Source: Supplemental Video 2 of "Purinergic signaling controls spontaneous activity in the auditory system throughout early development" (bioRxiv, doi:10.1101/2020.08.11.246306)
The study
The authors examine electrical and calcium activity in the mouse auditory system before hearing begins, in isolated cochleae and in the brains of awake pups, and test which signals are involved.

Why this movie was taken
It illustrates how calcium activity is scored. It shows a cochlea isolated from a newborn (P0) Pax2-Cre;R26-lsl-GCaMP3 mouse, with nearly all cochlear cells expressing the calcium sensor GCaMP3 (green, brighter when calcium rises). No drug is indicated. Single panel, confocal, 20x objective, 2 images per second, near 32-34°C. The opening frame labels the inner hair cells and inner supporting cells, with dashed lines marking their bands. White overlays are added by software, not fluorescence: squares mark grid regions of supporting cells scored active, dots mark inner hair cells scored active. A clock at lower right reads 150 s at the end. No scale bar; the original field was 354 x 354 µm, but whether this movie shows all of it is not stated. Cochlear region (apex, middle or base) not stated.

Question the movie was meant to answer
When and where does calcium change in inner supporting cells and inner hair cells, and how, if at all, do the two relate?

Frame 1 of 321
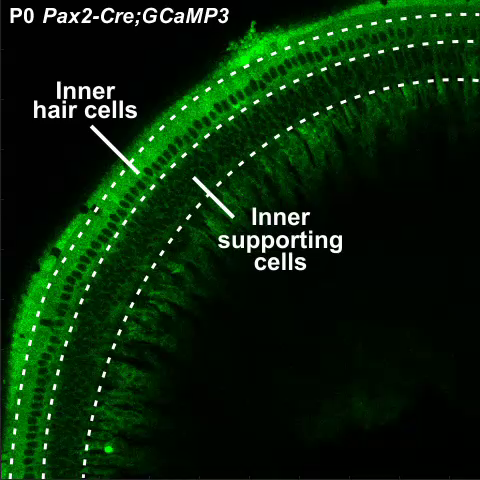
This is the sensory epithelium of a newborn mouse cochlea, well over a week before hearing begins. Inner hair cells, the future sound receptors, form a single curved row of dark ovals. On their inner side lies a broad band of inner supporting cells, part of the transient Kölliker's organ. The brighter tissue on the other side of the row probably includes the outer hair cell region and its supporting cells.

In other work on prehearing cochleae, supporting cells spontaneously release ATP, which acts on their P2RY1 receptors to release stored calcium. The calcium opens TMEM16A chloride channels, and the accompanying potassium efflux depolarizes nearby hair cells [PMC7015667]. Their calcium spikes then drive glutamate release onto auditory neurons, without sound. Whether that coupling already operates at P0 is what this recording can address, by scoring GCaMP3 rises in both cell types, though timing alone cannot identify the messenger.

This labelled opening picture shows the anatomy rather than activity: the supporting-cell band is evenly dim, the hair cells are dark, and no region or cell is marked, but a title image need not carry any scoring. Brightness also depends on sensor expression and focal depth, so the brighter outer tissue need not have higher calcium. One isolated bright, rounded body beyond the supporting-cell band may be a damaged cell; a single frame cannot tell.

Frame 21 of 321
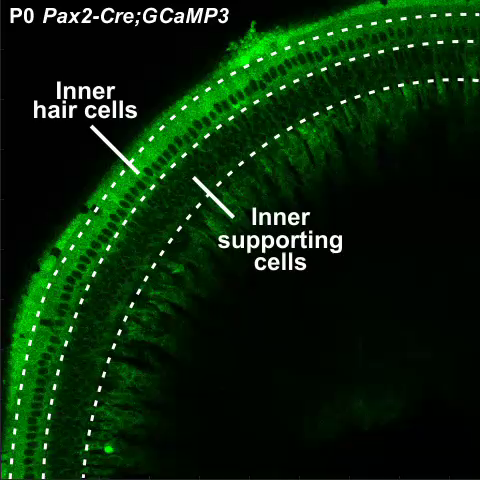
Nothing can be learned here about whether the inner supporting cells or inner hair cells are active, because the picture is the same one held still. GCaMP3 looks low in the supporting-cell band and each hair cell keeps its dark outline, but with no new image no rise or fall in either cell type could show.

The labels are still up and no clock has started, and 150 s at 2 images per second needs about 300 of the 321 frames, which fits these first 21 or so being a title card. The unchanged bright rounded body is therefore no better evidence of a damaged cell than before. The picture is useful as a map of the two cell bands, but it is not a resting baseline: a title still may be an average of several moments, which would hide brief calcium events.

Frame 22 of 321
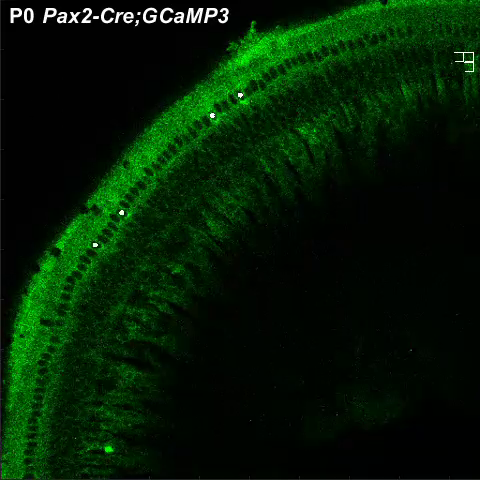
A few inner hair cells and one small patch of inner supporting cells are now scored active, but they are not neighbours. The four marked hair cells sit in two loose pairs with unmarked cells between them. The small cluster of marked supporting-cell squares lies at one end of the visible band, well over a dozen hair cells from the nearest dot. So this moment gives no sign of supporting cells driving adjacent hair cells.

The hair cells could be firing their own calcium spikes, since immature inner hair cells elsewhere fire through Cav1.3 channels. However, the marked cells still look dark around their dots, so small threshold crossings or noise are equally possible.

The grainier image shows that live recording has begun, with both cell types already partly active at its start; the smoother opening picture was probably an average over time.

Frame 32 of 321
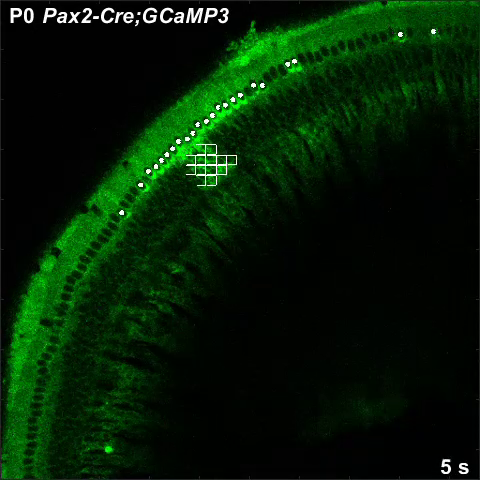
The inner supporting cells and inner hair cells now share their first clear calcium event, which supports local coupling already operating at P0. A small supporting-cell focus is scored near 4 s, together with two hair cells alongside it. By 5 s the focus has enlarged several-fold, and nearly 20 neighbouring hair cells form an almost continuous active run, reaching well beyond the focus on both sides.

ATP from supporting cells, followed by potassium release, could probably recruit hair cells this way, but the near-simultaneous onset cannot fix the order or the messenger. The GCaMP3 rise is strongest along the inner edge of the hair-cell row, so it may include hair-cell basal cytoplasm, closely wrapping inner phalangeal cells, or both.

A separate hair-cell pair stayed active for seconds beforehand, with a bright inner edge and no scored focus nearby, so my suggestion of noise was too broad: some activity is probably independent.

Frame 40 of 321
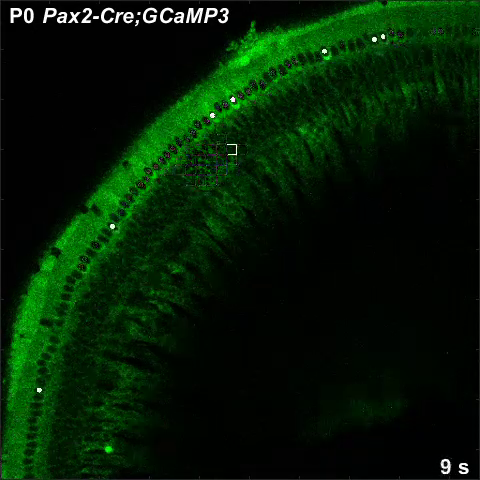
The shared calcium event widens, peaks near 6–7 s, then shuts down in both cell types by 9 s, so the overlap covers its decline as well as its onset. The inner hair cell run grows at both ends to about 30 cells, while the supporting-cell focus gains only a few squares on one side. The hair-cell response thus extends far beyond the scored focus, as a diffusing signal such as potassium might produce. Subthreshold supporting-cell calcium or a signal along the inner phalangeal cells is also possible.

The supporting cells nearest the hair cells fall silent first, and the last active square lies on the late-recruited side. This suggests a brief, travelling transient lasting a few seconds. Hair cells drop out patchily as GCaMP3 dims along their inner edge, probably as they repolarize and clear calcium; the faint marks left behind are compression residue.

A few distant hair cells remain scored without a nearby focus, consistent with some independent activity.

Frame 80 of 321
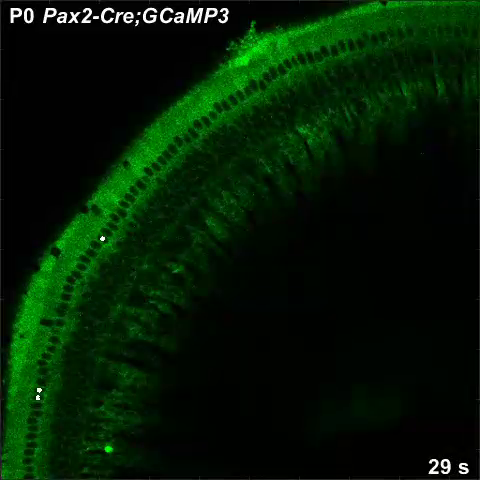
Supporting-cell activity does not always recruit hair cells. A new focus appears along the band from the first at 12 s, grows to about a dozen squares and lasts until 15.5 s. No adjacent inner hair cell is scored until one nearby joins as the focus is ending. GCaMP3 rises mostly in supporting cells well inward of the row and hardly at all beside the hair cells, so too little potassium probably reached them, although heavy image smoothing here could hide a faint rise.

A third focus then shows the supporting cells scored first. It starts at 16.5 s with four squares and no local hair cell; one hair cell beside it joins at 17 s, several more at 17.5 s, and about 15 by 18 s, some with the bright inner edge seen in the first event. The focus lengthens along the band to about 15 squares before both cell types shut down by 23 s. Two of three main foci have now engaged local hair cells, so the coupling recurs but is graded or conditional.

Between 23 and 29 s only scattered hair cells are scored, with no supporting-cell focus. One of these was also marked at 9 s, which suggests intrinsic firing or a noisy, near-threshold cell.

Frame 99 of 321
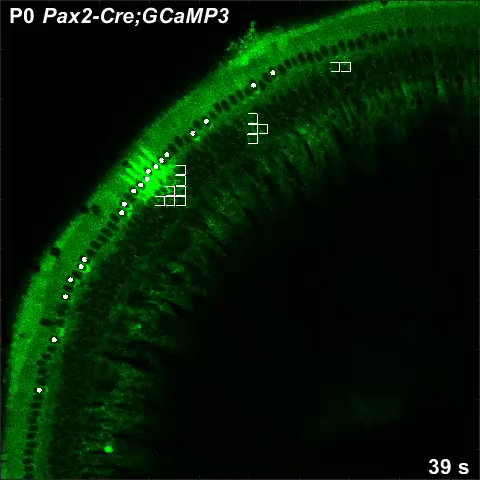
The supporting cells now produce two events with very different effects on the hair cells. One starts at 35 s with a single square and spreads to a handful by 37 s, yet only one hair cell in its vicinity is scored and GCaMP3 beside the row there stays flat, so it resembles the weak focus at 13 s. At 37.5 s GCaMP3 brightens faintly along the inner edge of the hair cells elsewhere, by about a quarter and with no cell or region scored. Half a second later a second focus ignites there: the first square and three hair cells are scored together, and by 39 s nine hair cells beside it are active, more evidence for graded local coupling.

This second GCaMP3 rise is brightest around the hair cells, outside the scored squares, and continues as radial stripes across their outer side. That favours inner phalangeal cells contributing, with pillar cells probably forming the stripes, so the scored squares understate the supporting-cell response.

About ten more hair cells are scored far along the row, some with small bright spots at their inner edge, but separated by silent neighbours. Simple potassium diffusion from one focus would struggle to skip cells, so intrinsic firing or patchy local signals seem likelier there.

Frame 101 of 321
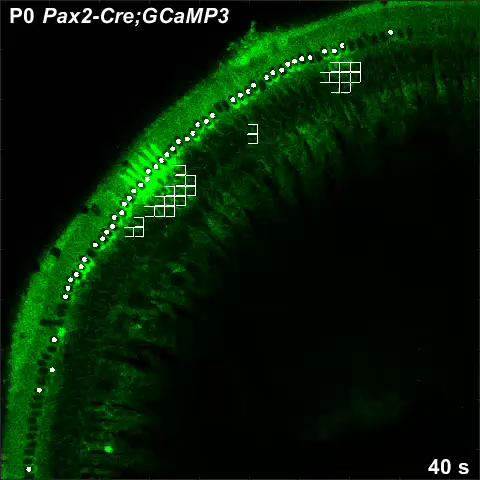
The inner hair cells now fire over most of the visible row, the largest response so far: scored cells rise from about 19 to about 46 within a second. The second supporting-cell focus lengthens along the row, and another farther along grows from two squares to roughly nine. Hair cells between these foci fill in patchily rather than as one advancing front, so several sources probably raise potassium together and cells fire as each reaches threshold.

Many scattered hair cells I attributed to intrinsic firing or patchy signals are now absorbed into the active run, so they were more likely early responders; a few distant ones remain isolated. Likewise, calling the middle focus weak was premature, since neighbouring hair cells fire as it shrinks, although the other foci could be driving them.

GCaMP3 forms separate crescents at the inner edges of many newly scored hair cells, favouring hair-cell basal calcium there. The bright radial stripes stay confined to the second focus, so hair-cell recruitment spreads well beyond visible supporting-cell calcium.

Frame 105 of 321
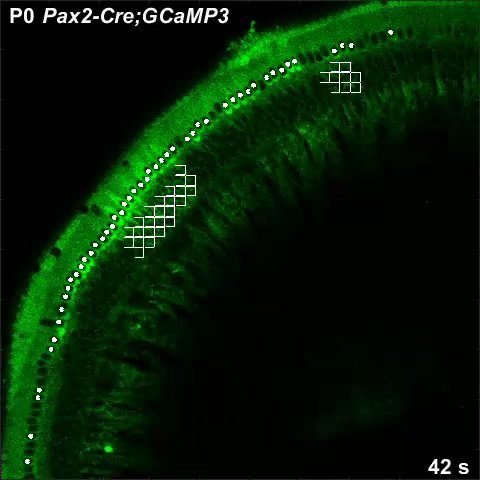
The inner hair cells reach their largest response, about 59 scored at once at 41 s, filling nearly the whole run between the foci and well beyond both ends; by 42 s the number has already fallen to about 49. Supporting cells peak at the same time, with about 34 squares.

The supporting-cell calcium rise is also travelling along the epithelium. GCaMP3 fades first where the second focus began, while the bright zone and radial stripes reappear weaker about half a dozen hair cells along, away from the other foci, and newly scored squares appear at that end. This fits regenerative spread by ATP release, IP3 through gap junctions, or both, and the moving stripes suggest that pillar cells probably share the wave. The hair cells ahead of it had already joined by 41 s, so their recruitment outran the visible wave.

The two cell types do not switch off together. Several hair cells near the far focus go silent by 42 s although its supporting-cell squares stay on, whereas hair cells near the middle focus keep firing about 2 s after its squares vanish. Hair cells therefore probably follow local potassium and their own repolarization, rather than simply mirroring supporting-cell calcium, although scoring thresholds could exaggerate the mismatch.

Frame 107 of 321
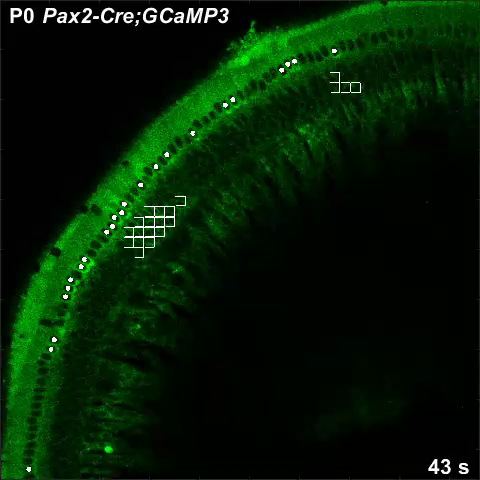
The hair cells are now leaving the event together. About 49 were scored active, roughly 40 half a second later and only about 23 by 43 s, so most of the drop comes in the last half-second. Cells fall silent all along the row, leaving single cells and short clusters, several with bright inner crescents. That favours each hair cell repolarizing and clearing calcium on its own schedule, probably as shared potassium drive wanes, rather than an "off" wave.

The supporting cells shut down more slowly and, in the larger focus, directionally. Squares continue to disappear from the end where it began, while the leading end neither advances nor retreats, so the wave has stalled. The radial stripes fade too. Some hair cells beside the leading end go dark while its squares persist, as they do near the shrinking far focus. Supporting-cell calcium can therefore outlast local firing, perhaps because store calcium clears more slowly than potassium, though scoring thresholds could contribute.

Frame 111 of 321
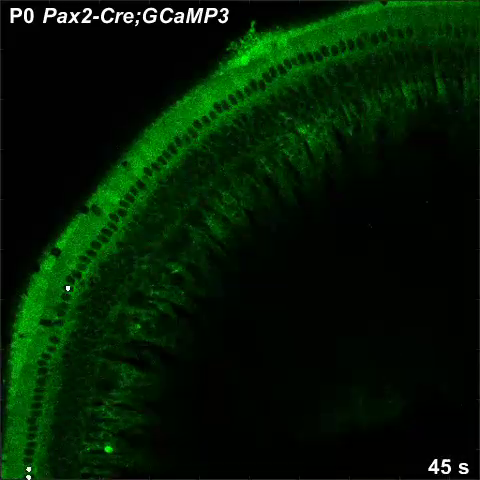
The combined event, which began at about 36 s, is ending in both cell types within roughly a second of each other. Scored hair cells fall from about 23 to 15, then 4, then 1 in half-second steps, and the crescents at their inner edges dim. This fits repolarization and calcium clearance once the shared potassium drive falls below threshold.

The far supporting-cell focus switches off first. The larger one then shrinks mainly from its hair-cell side, as the first event did, and its last square lies on the inner side, nearer where the wave began than its leading end. My earlier reading of a directional shutdown following the wave therefore fails at the end. One hair cell outlasts every square, so slower supporting-cell clearance was at most local.

At 45 s, two adjacent hair cells far along the row are scored without a supporting-cell focus in view. One was also marked at 43 s but not in between, suggesting intrinsic firing, near-threshold noise or input from outside the field.

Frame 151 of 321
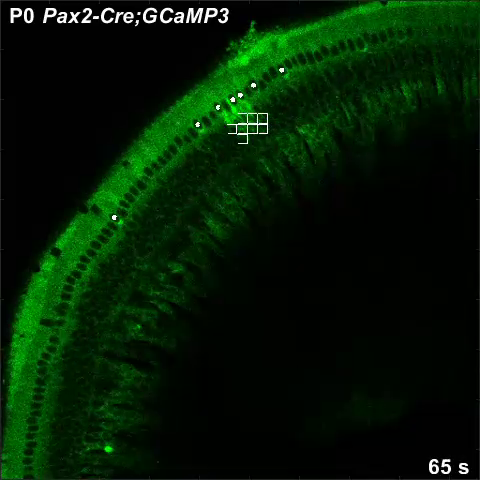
The epithelium rests after the combined event, then starts a new local one in which supporting cells are scored first. No inner supporting-cell focus is scored from 45 s to 62.5 s, a pause of about 18 s. Store refilling or insufficient ATP release may explain it, although a small or faint rise can fall below the scoring threshold.

Inner hair cells remain intermittently active meanwhile. About seven are scored at 58 s, including five near the end of the visible row, where an unseen focus beyond the field could drive them.

At 63 s one supporting-cell square appears as GCaMP3 brightens between it and the hair-cell row, with no local hair cell scored. The squares increase to three, then five at 64 s, when the first two hair cells beside them join. By 65 s eight squares face six hair cells separated by silent ones. Here the supporting-cell rise precedes hair-cell activity by about a second, as the ATP-then-potassium chain would predict, though order alone does not prove cause. GCaMP3 is brightest between hair cells and along their inner edge, again implicating inner phalangeal cells.

A distant scored hair cell has a bright inner crescent, and its neighbour was scored at 61 s. Such isolated rises favour genuine, probably intrinsic firing over noise.

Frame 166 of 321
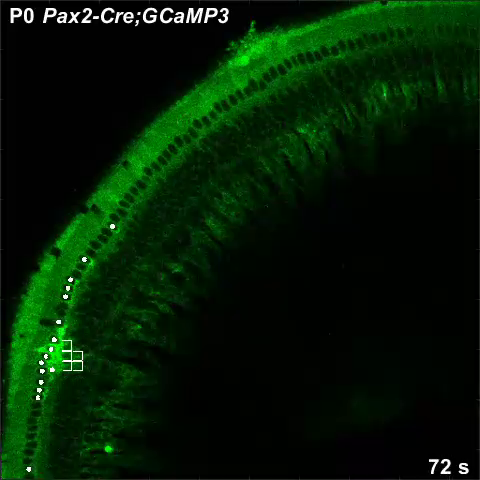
The supporting cells let one weak event die, then ignite another far along the row, and here local hair cells are scored first. The 65 s focus holds its squares at 66 s while the GCaMP3 beside the hair cells fades, and by 67 s it is off with one nearby hair cell left.

One inner hair cell is scored at 69 and 70 s with GCaMP3 in the supporting cells beside it at rest, so its firing probably began independently. Its neighbour joins at 71 s, when GCaMP3 has begun to rise faintly along the inner edge there, still with no square. The first square appears half a second later with four hair cells. By 72 s they sit within an event of about five supporting-cell squares and a patchy run of 14 hair cells. The second cell could thus reflect an early, unscored supporting-cell rise. GCaMP3 is again brightest outside the squares, around the hair cells and in a short outward spur, so inner phalangeal and probably pillar cells take part.

The distant hair cell with the inner crescent is scored again at 67 and 69 s, but not at 66 s, consistent with repeated intrinsic firing.

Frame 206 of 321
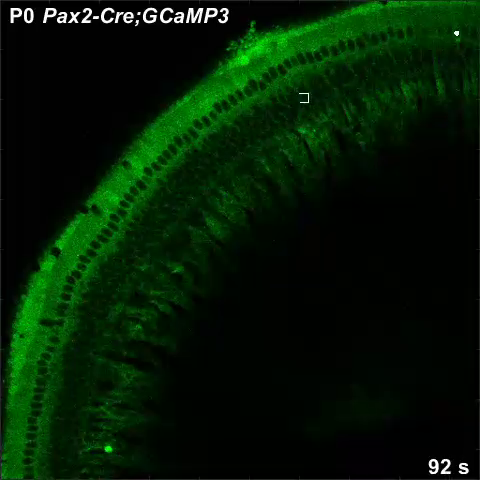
The supporting cells finish the 72 s event, rest, then produce another coupled event at the field edge, whose calcium rise spreads away from the hair cells. The 72 s event first peaks near 73.5 s with nine squares and about 21 hair cells, and its focus is off after 75 s, with only a few isolated hair cells left. At 79 s neither cell type is scored.

One square and two hair cells beside it are scored together at 81.5 s. By 84 s about 16 squares face about 20 hair cells, and GCaMP3 is bright next to the hair cells nearest the focus. The hair-cell run extends along the row far beyond the squares. By 86 s the squares nearest the hair cells are gone and an arc remains, mostly on the far side of the patch. That suggests an outward wave, perhaps carried by ATP or gap junctions, with its origin recovering behind it. Hair cells at an intermediate distance fall silent first, while those beside the focus and a more distant group last longer, which a single spreading potassium front would not predict. The event is over by 87 s.

A hair cell at the row's opposite end is scored from 88.5 s to past 92 s, with a small inner bright spot, suggesting intrinsic firing or an unseen source beyond the field. One isolated square from 91.5 s, without hair-cell response, could be a focus starting or noise.

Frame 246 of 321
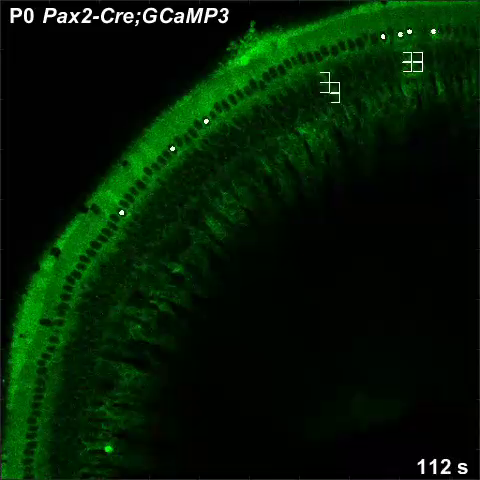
The supporting cells ignite three times here. The square seen at 92 s is off by 94 s, so it was probably noise or an abortive rise. At 99 s GCaMP3 brightens around two active hair cells and runs outward as a stripe, suggesting inner phalangeal and probably pillar cells, before any square is scored. One square follows half a second later and only five ever appear, yet scored hair cells reach 16 by 100.5 s. Scoring thus lags and understates rises next to the row, so earlier 'no focus in view' cases are weaker evidence for intrinsic firing.

At 105 s a few hair cells are scored as GCaMP3 begins rising beside them, and eight squares follow half a second later. By 107.5 s about 16 squares accompany about 33 hair cells, far beyond the focus. At 109 s the focus remains large, but most hair cells beside its centre are silent while a few on its flanks fire. All squares are off after 110 s.

At 112 s, after about 1.5 s with no square, two separate squares appear in the same image on either side of the former patch and grow to about eight by 112.5 s. They barely overlap the old patch, so they are probably new ignitions, although a wave whose middle stayed below threshold is possible. Four hair cells then become active near one group, none beside the other, so local coupling is again conditional.

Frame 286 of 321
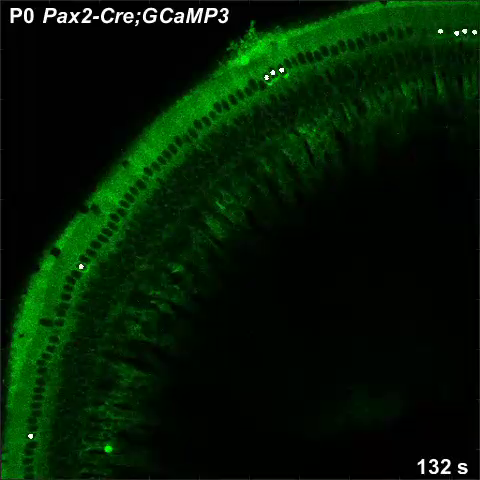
The supporting cells finish the 112 s event, rest, then show two foci, again with unequal hair-cell responses. At 113.5 s the 112 s groups hold ten squares in all, and about 12 hair cells are scored, most of them near one group and almost none beside the other; both groups are off by 116 s. At 120 s GCaMP3 brightens beside one hair cell that is scored in the same image, and two squares follow half a second later. At 122 s this focus of about eight squares accompanies about ten neighbouring hair cells, with GCaMP3 bright around them and patchy recruitment beyond. The farthest scored hair cell was already scored at 119 s, so the focus probably did not start its activity.

As that focus ends, another starts at 124 s farther along the band, with no squares linking the two, so it is probably a separate ignition. It reaches about ten squares but only two hair cells beside it are scored, and its GCaMP3 rise is much weaker than at the earlier focus, especially beside the row. It includes regions active up to 115 s, so those supporting cells can fire again about 9 s after falling silent, limiting any refractory period here.

One of those hair cells is scored again at 129 s and, with two neighbours, at 132 s. The trio has bright inner crescents while the supporting cells beside it stay at rest, favouring intrinsic firing, though lingering potassium could contribute. Four active hair cells at the field edge may reflect a focus outside it.

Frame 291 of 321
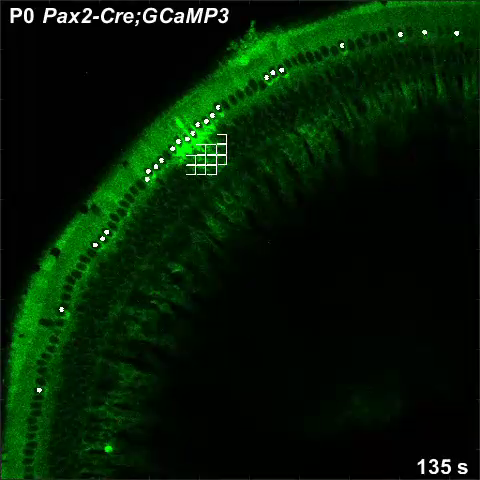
The supporting cells ignite a strong new focus, and the nearby inner hair cells join within the same second. At 134 s one square and one hair cell are first scored in the same image. Half a second later there are about six squares and four hair cells, and by 135 s about a dozen of each. Even the steps between images cannot show which cell type leads.

GCaMP3 is brightest between the squares and the hair cells and sends a spur outward past the row, again implicating inner phalangeal and probably pillar cells. The hair-cell run extends beyond this bright zone on both sides, as spreading potassium could produce. Three more hair cells start together past a silent gap, which simple diffusion explains less well.

The earlier trio stays scored throughout, without a scored focus, so its activity is sustained and began before this event. At the field edge, scored hair cells keep changing, so near-threshold flicker now seems likelier than my suggested steady drive from outside.

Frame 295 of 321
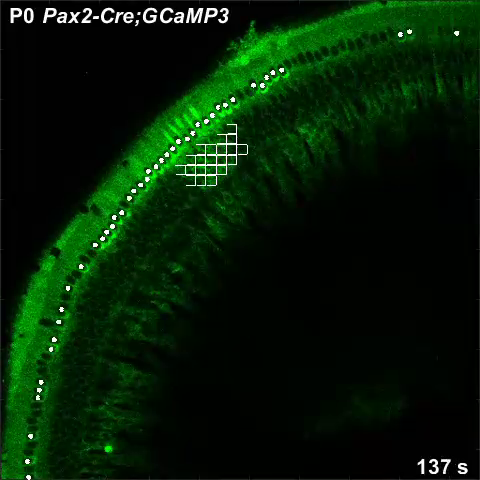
The inner hair cells amplify the 134 s event along the epithelium: scored cells rise from about 24 to 44, while the supporting-cell focus grows only from about 12 squares to 20 and stops expanding by 136 s. GCaMP3 beside the hair cells peaks near 135 s. The outward stripes, now about four where there was one, peak up to a second later, near 136 s, as if the rise spreads from the inner to the outer side of the row. Both are fading at 137 s with hair cells still active, so the inner phalangeal and probable pillar-cell response is already waning.

The hair-cell run is continuous next to the focus and sparser farther away. Towards one end, scattered cells join within about 1.5 s, probably too fast for potassium diffusing from this focus alone. In live prehearing mice, too, activity spreads along the hair cells faster than the supporting-cell wave [PMC11695946]. Rapid electrical spread through gap-junction-coupled supporting cells, an unseen source or intrinsic firing could contribute.

The three hair cells I set apart beyond a silent gap now look more like early responders, since the gap has nearly filled. Several cells there show inner crescents, supporting genuine hair-cell calcium.

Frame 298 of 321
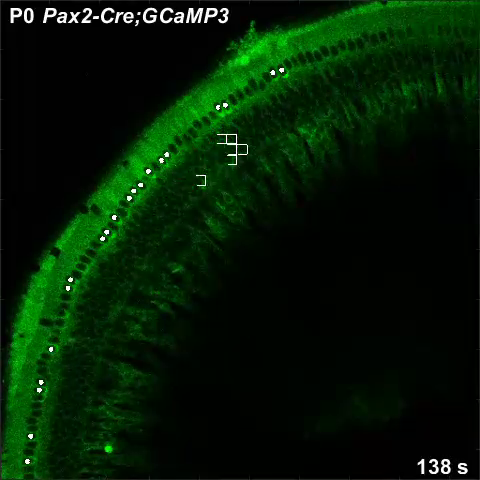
The supporting cells shut this event down from the hair-cell side inward. The focus shrinks from about 20 squares to an arc, then to about five, all inside the former patch. That suggests recovery beginning near the hair cells, as in earlier events, rather than a wave still advancing. The radial stripes disappear too, so the probable pillar cells recover as well.

Scored hair cells fall from about 44 to 20 in roughly 1.5 s, leaving an inactive gap beside the focus where the stripes were brightest, with cells on both sides of it still firing, some with inner crescents. Potassium clearing first at its source could produce this gap, and depolarization block there is also possible. The difference is small, however: cells farther out do not on average stop measurably later, and many flank cells drop out patchily, so each hair cell's own repolarization and calcium clearance probably matter as much as distance from the focus.

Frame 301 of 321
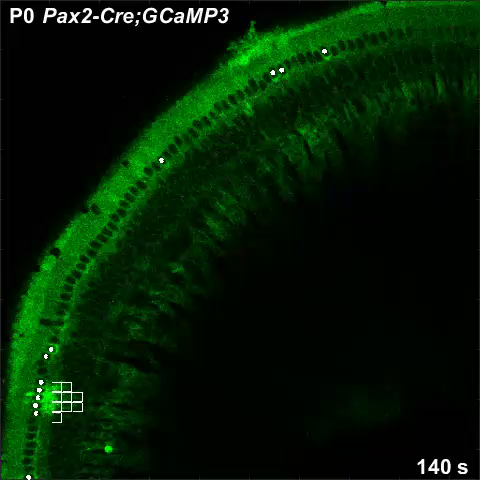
The supporting cells ignite a new focus far along the band just as the 134 s event dies. The old focus falls from five squares to one at 139 s, when three squares appear at the new site, then goes off as the new one reaches about eight by 140 s. No squares link the two sites, so this is probably a separate ignition rather than a travelling wave. At 140 s one or two supporting cells on the old event's flank also brighten, unscored and with no hair cell active beside them.

Most hair cells on the old event's flanks are now silent. At the new site, active hair cells go from a pair to five in a row within a second. GCaMP3 is brightest between them and the squares, with an outward spur, again suggesting inner phalangeal and probably pillar cells.

That pair was active well before any square was scored there, since soon after the 134 s event began, while GCaMP3 in the supporting cells just inward of it stayed at rest until the new focus appeared. Its firing is therefore better explained as carried over from the previous event, or as intrinsic, than as an early response to this focus. A nearby hair cell with a bright crescent also stays active throughout and gains an active neighbour, so the new focus did not start its firing.

